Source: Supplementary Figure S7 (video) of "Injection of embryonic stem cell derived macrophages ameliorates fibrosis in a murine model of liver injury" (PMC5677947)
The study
The authors make macrophages in culture from mouse embryonic stem cells, compare them with macrophages grown from mouse bone marrow, and test them in mouse models of liver injury. They also make macrophages from human induced pluripotent stem cells.

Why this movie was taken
It is one of three videos of a live phagocytosis assay. Macrophages in a 96-well plate are stained with CellMask deep red (plasma membrane, shown red) and NucBlue (nuclei, blue). pHrodo Green zymosan bioparticles, which fluoresce in an acidic environment such as inside the cell, are added immediately before imaging (green). Single field, 40× objective, Operetta high-content system, one image every 5 min; the printed clock runs from 0 to 140 min. No scale bar is seen in the frames supplied. The caption does not say which macrophages are shown: probably mouse, bone marrow- or stem cell-derived, but the type, any treatment and even the species are not certain.

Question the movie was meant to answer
Do these macrophages take up the particles, and if so when, how fast and in how many cells?

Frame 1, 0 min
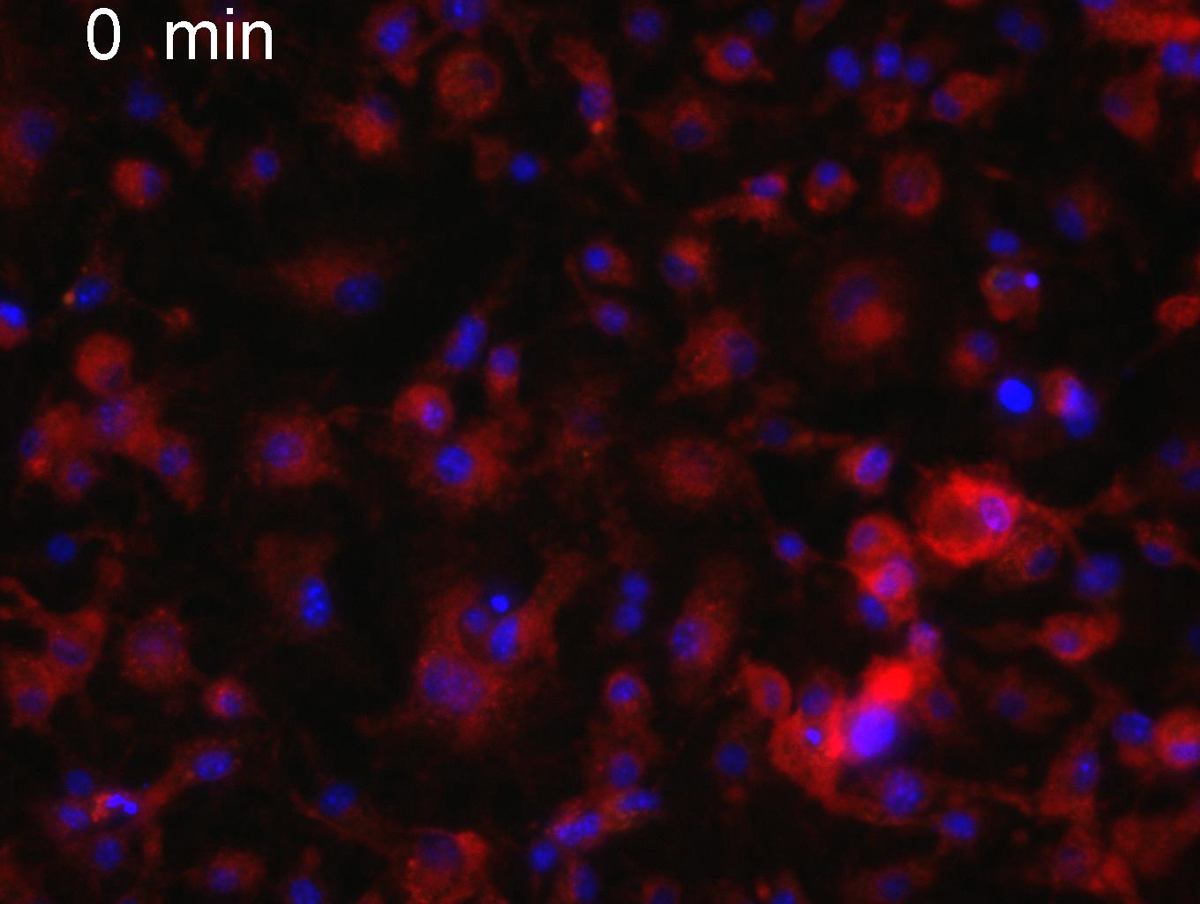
These are cultured macrophages, professional phagocytes about to meet zymosan, fragments of yeast cell wall rich in β-glucan and mannan. In other work, macrophages recognise zymosan through Dectin-1, with help from TLR2, complement receptor 3 and mannose receptors. Actin then pushes the membrane around the particle and seals it into a phagosome, which fuses with endosomes and lysosomes while V-ATPase pumps protons in. pHrodo brightens as that compartment acidifies, so the assay reports capture plus phagosome maturation, and its signal should lag behind binding and engulfment.

At time zero no cell shows pHrodo signal. Acidified cargo is therefore not detectable yet, though nearly dark particles could already be settling or touching cells unseen. The macrophages are adherent and varied: some are rounded or broadly spread, others elongated with thin processes, and several sit in contact clusters. This mix is typical of macrophage cultures and does not reveal their source. CellMask outlines cell bodies but also gives a grainy interior, probably from out-of-focus membrane and dye already endocytosed. A few nuclei are small, compact and intensely NucBlue-stained, probably dying cells, which neighbours might also clear. One strongly labelled cell has a paler centre with its nucleus pushed aside, perhaps by a large vacuole.

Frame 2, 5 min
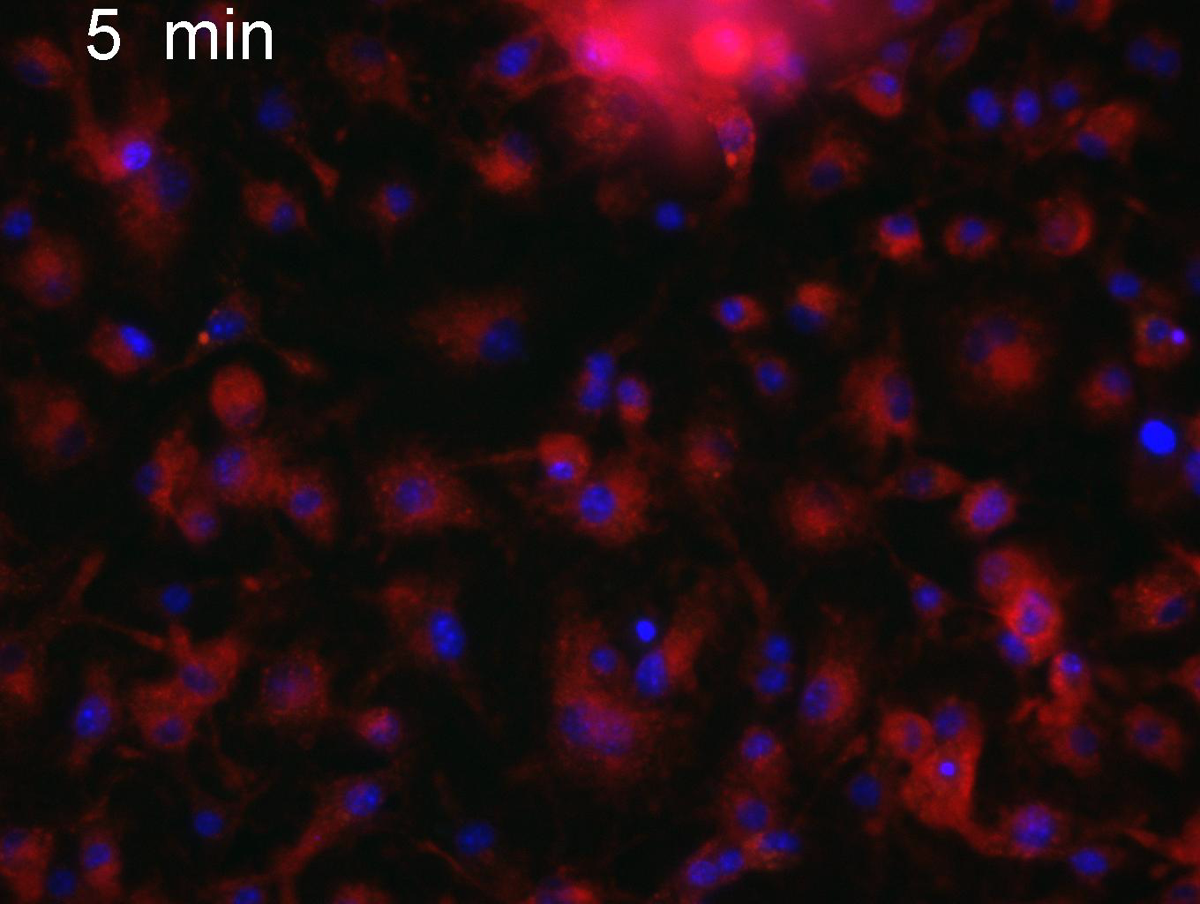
The macrophages still show no pHrodo signal, so none has built up detectable acidified cargo after 5 minutes. Zymosan may still be settling, or may already be bound or held in young, near-neutral phagosomes; this reporter cannot tell these apart.

Most cells keep their shapes and neighbours. Their shared displacement is a shift of the field, not migration.

The main change is in attachment. The strongly labelled cell with the pale centre is gone, as are the large, blurred, intensely stained cell and the bright body beside it in the nearby cluster, while the flatter cells around them remain. Loss this fast and complete suggests weakly attached, perhaps dying cells lifted off, probably by fluid movement after particle addition. I would therefore hold the vacuole idea more loosely.

A hazy mass carrying CellMask and NucBlue now lies over the layer elsewhere, probably a floating cell clump above the focal plane. Whether it includes the lost cells cannot be told.

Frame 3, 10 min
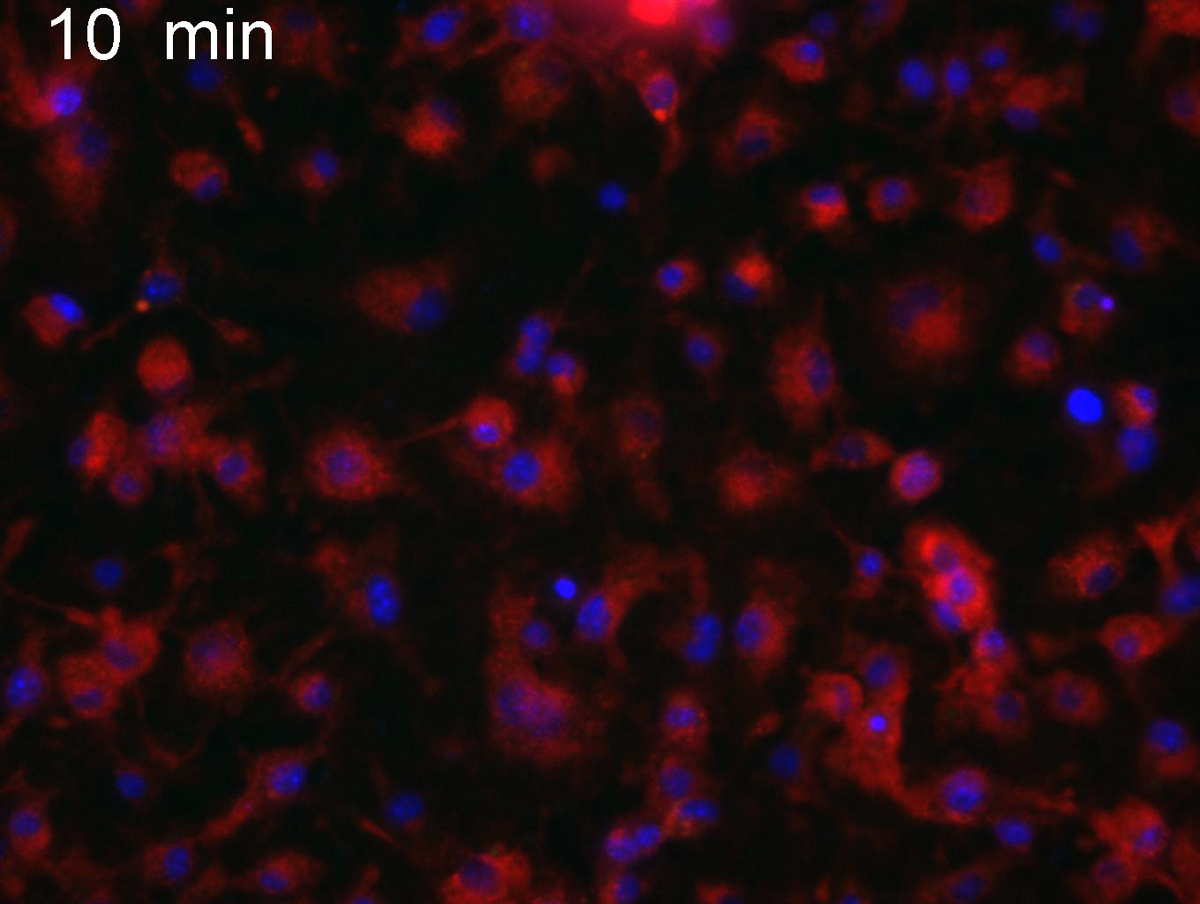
The macrophages still show no clear pHrodo signal at 10 minutes, so capture, internalisation or acidification has not yet yielded detectable cargo. The reporter cannot say which step is limiting.

The cells themselves are active. In one contact cluster, two neighbours draw together: their nuclei lie closer, and CellMask is stronger around the upper cell, with a bright ridge at its margin. The membrane is probably folding or piling up as the cells contract and overlap, through actin remodelling. Ruffling over unseen zymosan is possible, but ordinary motility or a focus change would look similar. Elsewhere, an elongated macrophage seems to extend a curved process toward a pair of nuclei that have also moved closer together. Most other cells hold their arrangement, so there is no layer-wide response.

The hazy mass stays over the same cells through the field shift, though its halo has shrunk, so it is probably settled or loosely attached rather than freely floating. The compact, intense nuclei persist, with no sign of clearance.

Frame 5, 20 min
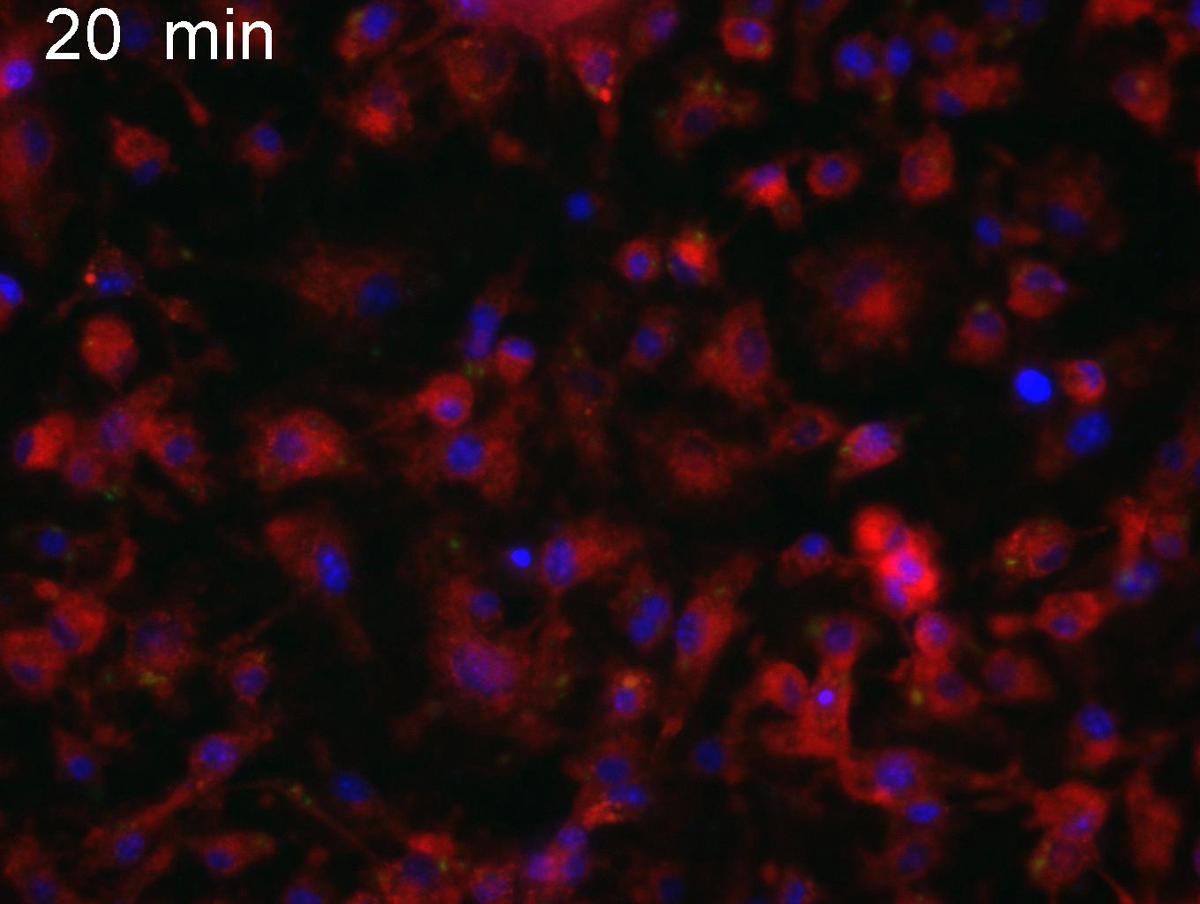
The first macrophages now hold detectable acidified zymosan. Faint pHrodo specks appear in only a few places at 15 minutes, but by 20 minutes small puncta lie near roughly two in five nuclei. Most are in the outer cytoplasm or beside the nucleus, and several cells have more than one, as expected of separate phagosomes. The 15 to 20 minute lag fits binding, engulfment and then proton pumping by V-ATPase, though particle settling probably accounts for part of it. The signal is still weak, perhaps because these phagosomes are young and only partly acidified. Specks over very faint processes or apparently bare areas cannot be assigned to a cell, and many macrophages remain negative.

Shape changes accompany this: one rounded macrophage flattens into an angular form with puncta at its margin, perhaps spreading around particles. The curved process noted at 10 minutes has withdrawn, so it was a transient protrusion. The tight cluster stays contracted, without clear pHrodo signal.

One small, intense nuclear body pressed against a rounded, pHrodo-negative macrophage loses over half its NucBlue signal between 15 and 20 minutes, perhaps because the macrophage is taking it in and degrading it, or because it is lifting away.

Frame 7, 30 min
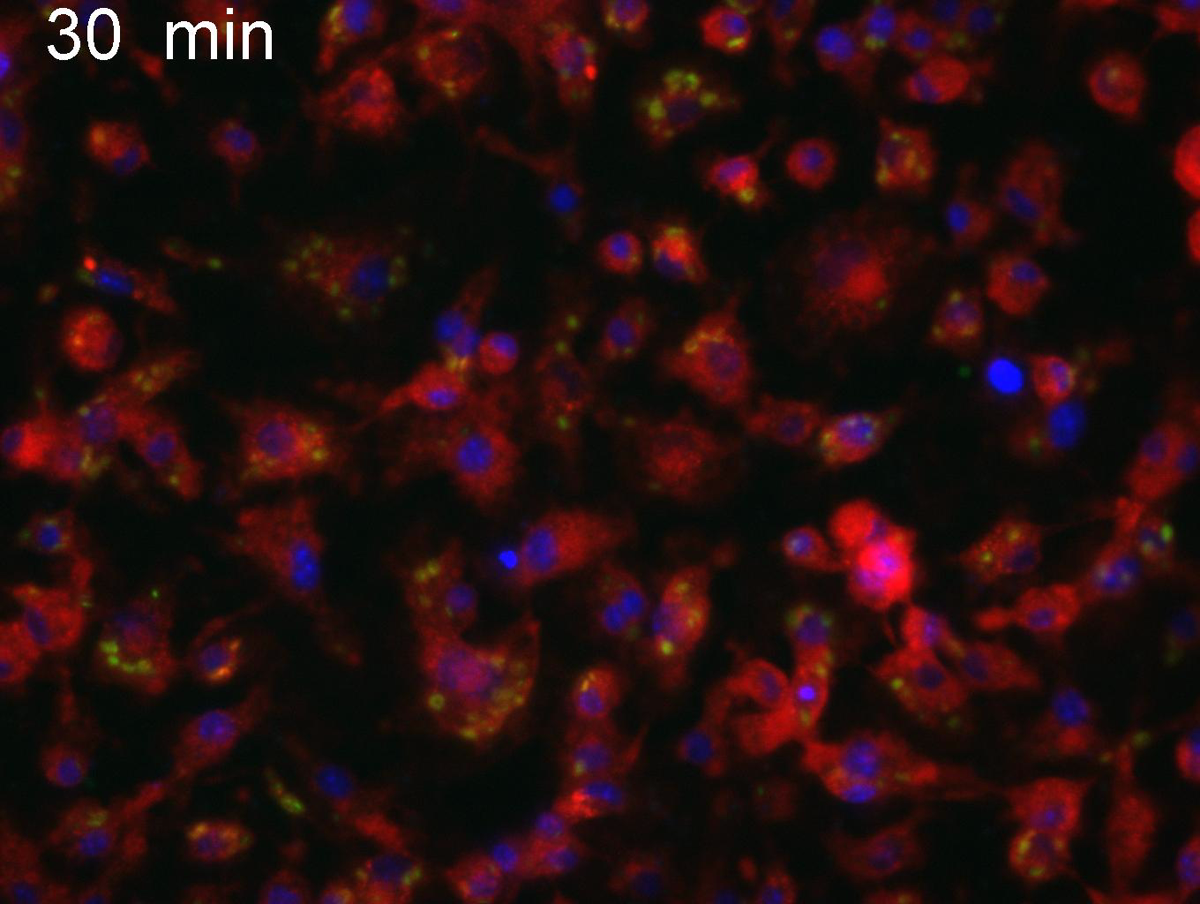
Uptake has moved from scattered first events to a response across the population: by 30 minutes most macrophages hold acidified zymosan, many in several phagosomes. Cells with faint specks at 20 minutes now carry brighter ones, so their phagosomes are probably still acidifying. Other cells turn positive for the first time, and puncta multiply within cells through 25 minutes, pointing to continuing capture or to earlier, silent phagosomes crossing the detection threshold.

Load varies greatly. One macrophage packs large puncta around its nucleus, and a big spread cell carries many along one margin, whereas the very broad cell with dense central CellMask, several rounded cells and the tight cluster show little or none. Particle encounter, receptor level or health could each explain this.

Some eaters also become more compact: the big spread cell gains a sharper edge, and an elongated neighbour shortens as it fills, perhaps through actomyosin contraction. A faint speck beside a large, intense nucleus has no visible host cell, so pHrodo alone does not prove ingestion.

The small nuclear body on the rounded macrophage is no longer visible by 25 minutes. It was either cleared or detached; NucBlue alone cannot say which. The other intense nuclei remain.

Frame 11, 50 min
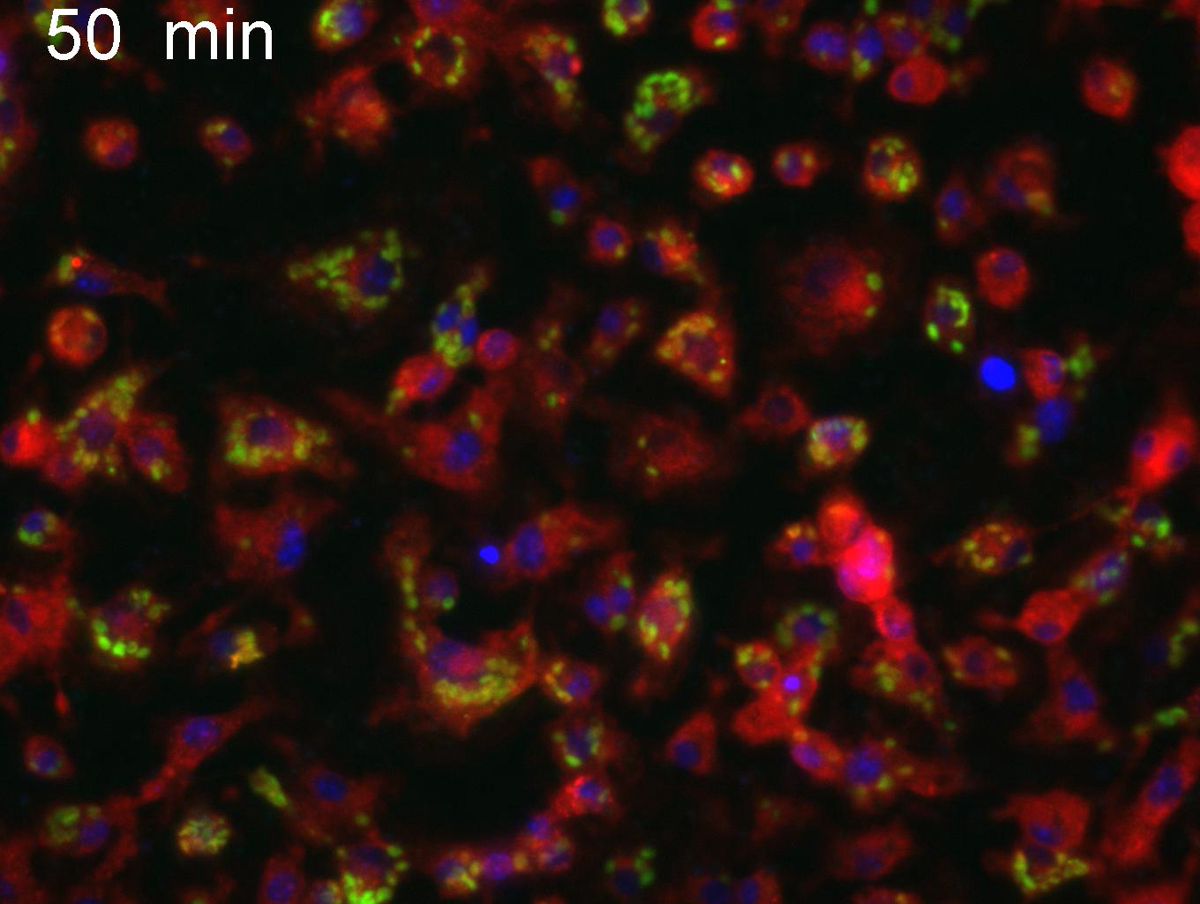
The macrophages are still loading: acidified zymosan builds up steadily from 30 to 50 minutes, with total pHrodo signal rising more than threefold and no plateau. Cells already positive gain brighter and more numerous puncta, so young phagosomes are probably still acidifying while new ones cross the detection threshold. In the heaviest eaters, puncta crowd around the nucleus, in one as an almost continuous ring. In other macrophages, dynein helps carry phagosomes inward, most persistently when they are large (PMC5719076); here, cell compaction could produce the same pattern.

Late responders join in. The very broad cell with dense central CellMask acquires a few puncta beside that centre, so it was slow or sparsely loaded, not incapable. A flat, angular cell rounds up by about 45 minutes as puncta appear. In contrast, a spread cell holds just two clear puncta from 40 to 50 minutes, and several rounded cells and the brightly stained cluster remain largely negative, although strong CellMask could hide weak pHrodo.

The remaining intense nuclei persist. One small body lies within the outline of a macrophage that has its own nucleus and moves with it, so it may already be engulfed rather than ignored.

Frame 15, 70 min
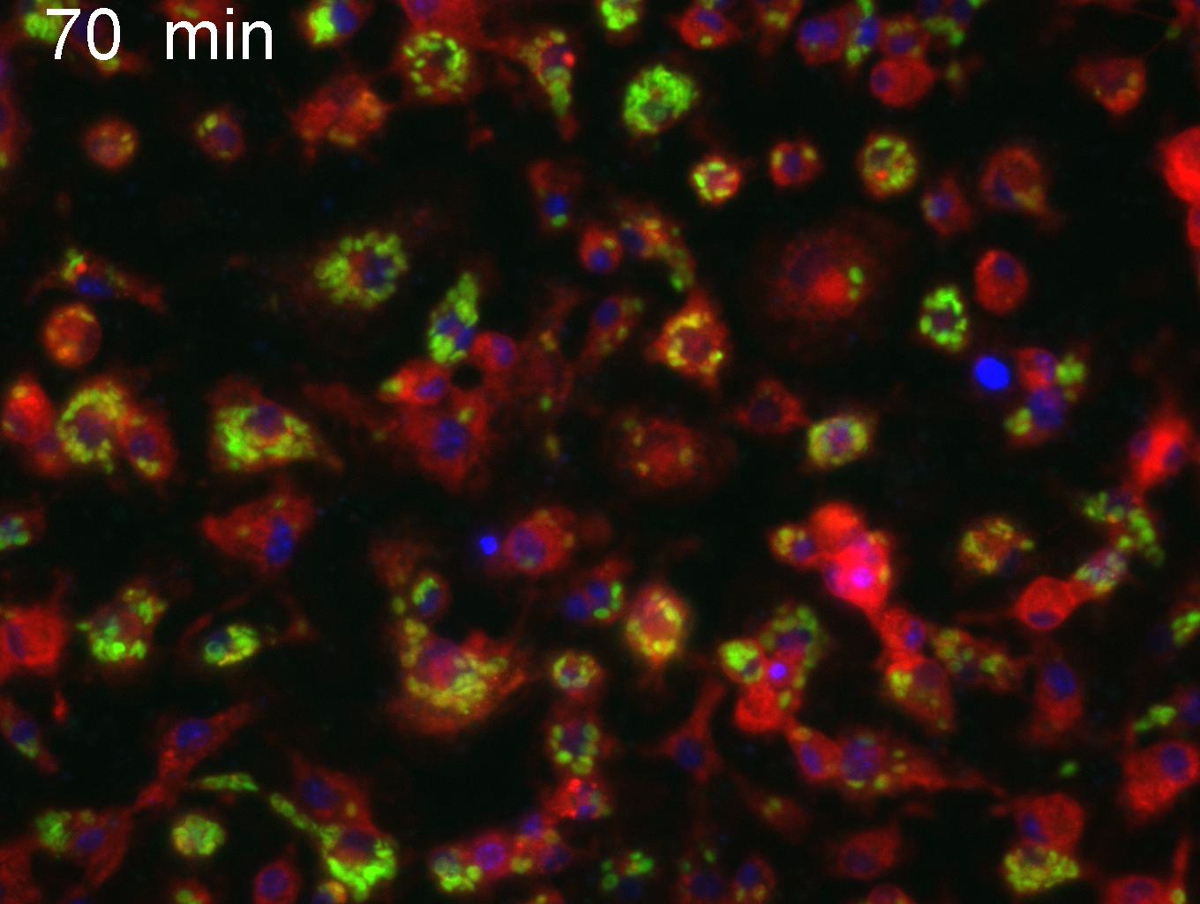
The heaviest eaters are still gaining acidified zymosan between 50 and 70 minutes, and several now change shape around it. One with a partial ring of phagosomes becomes a rounded, packed cell. A pointed macrophage loses its tapered end and gathers its puncta around the nucleus by 65 to 70 minutes, and an elongated one rounds over the same period. Cortical contraction is the likely cause, perhaps with loss of adhesion as membrane is used for phagosomes, though unloaded cells also round.

Loading does not immobilise every cell: one stretches toward a neighbour by 65 to 70 minutes with puncta filling the extension, so phagosomes can occupy protrusions as well as the perinuclear region.

The broad cell with the dense centre still has only about two clear puncta, now somewhat brighter. This suggests continued acidification with little new capture there. Some rounded cells remain almost negative, so the population stays uneven. The remaining intense nuclei are unchanged, including the small body within a macrophage outline, where prior engulfment cannot be excluded.

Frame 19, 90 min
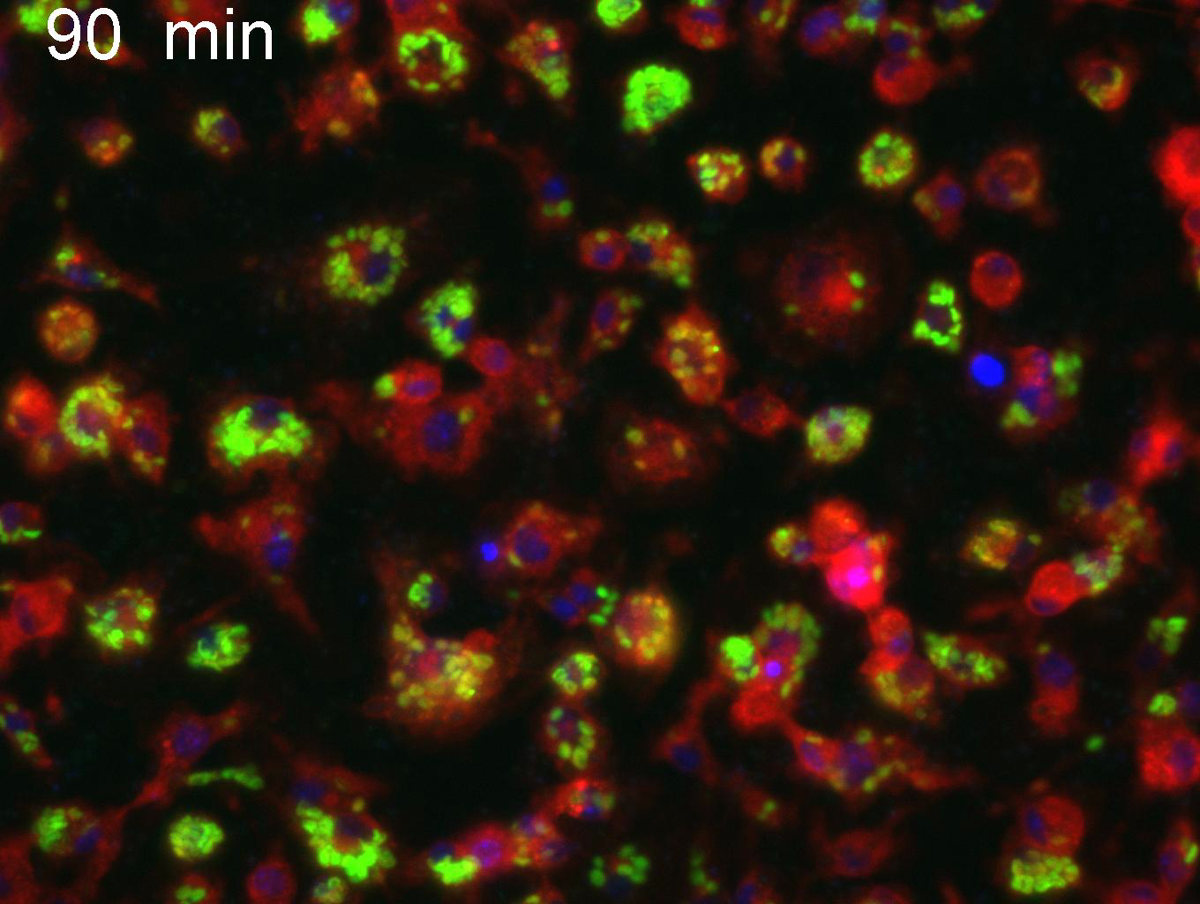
Most macrophages that ate early are still building acidified cargo between 70 and 90 minutes, mainly deepening existing loads: total pHrodo signal rises by about a third while few cells turn positive. Phagosomes pack into near-continuous rings or crescents. Continued acidification, crowding or phagosome fusion could each contribute, and the merging means puncta no longer count particles reliably.

One heavily loaded macrophage does the opposite. Its phagosomes brighten until 80 minutes, then lose over half their pHrodo signal by 90, all together and in place, while an adjoining loaded cell keeps brightening. Its CellMask spreads and strengthens and its nucleus begins to stain more intensely. Loss of phagosome acidity in a dying cell is the likeliest reading, from failed proton pumping or leaking phagosomes; bleaching or focus should not spare its neighbour.

Compaction spreads too. A tapered eater gathers its phagosomes into a bright crescent, while an elongated cell beside the bright cluster shortens into a brighter oval. The phagosome-filled extension noted at 70 minutes has withdrawn.

Rounding can reverse: a ring-loaded cell becomes rounder by 80 minutes, then lengthens toward a nearly empty neighbour, though no cargo transfer is visible. The broad, dense-centred cell shows a faint extra punctum from about 80 minutes.

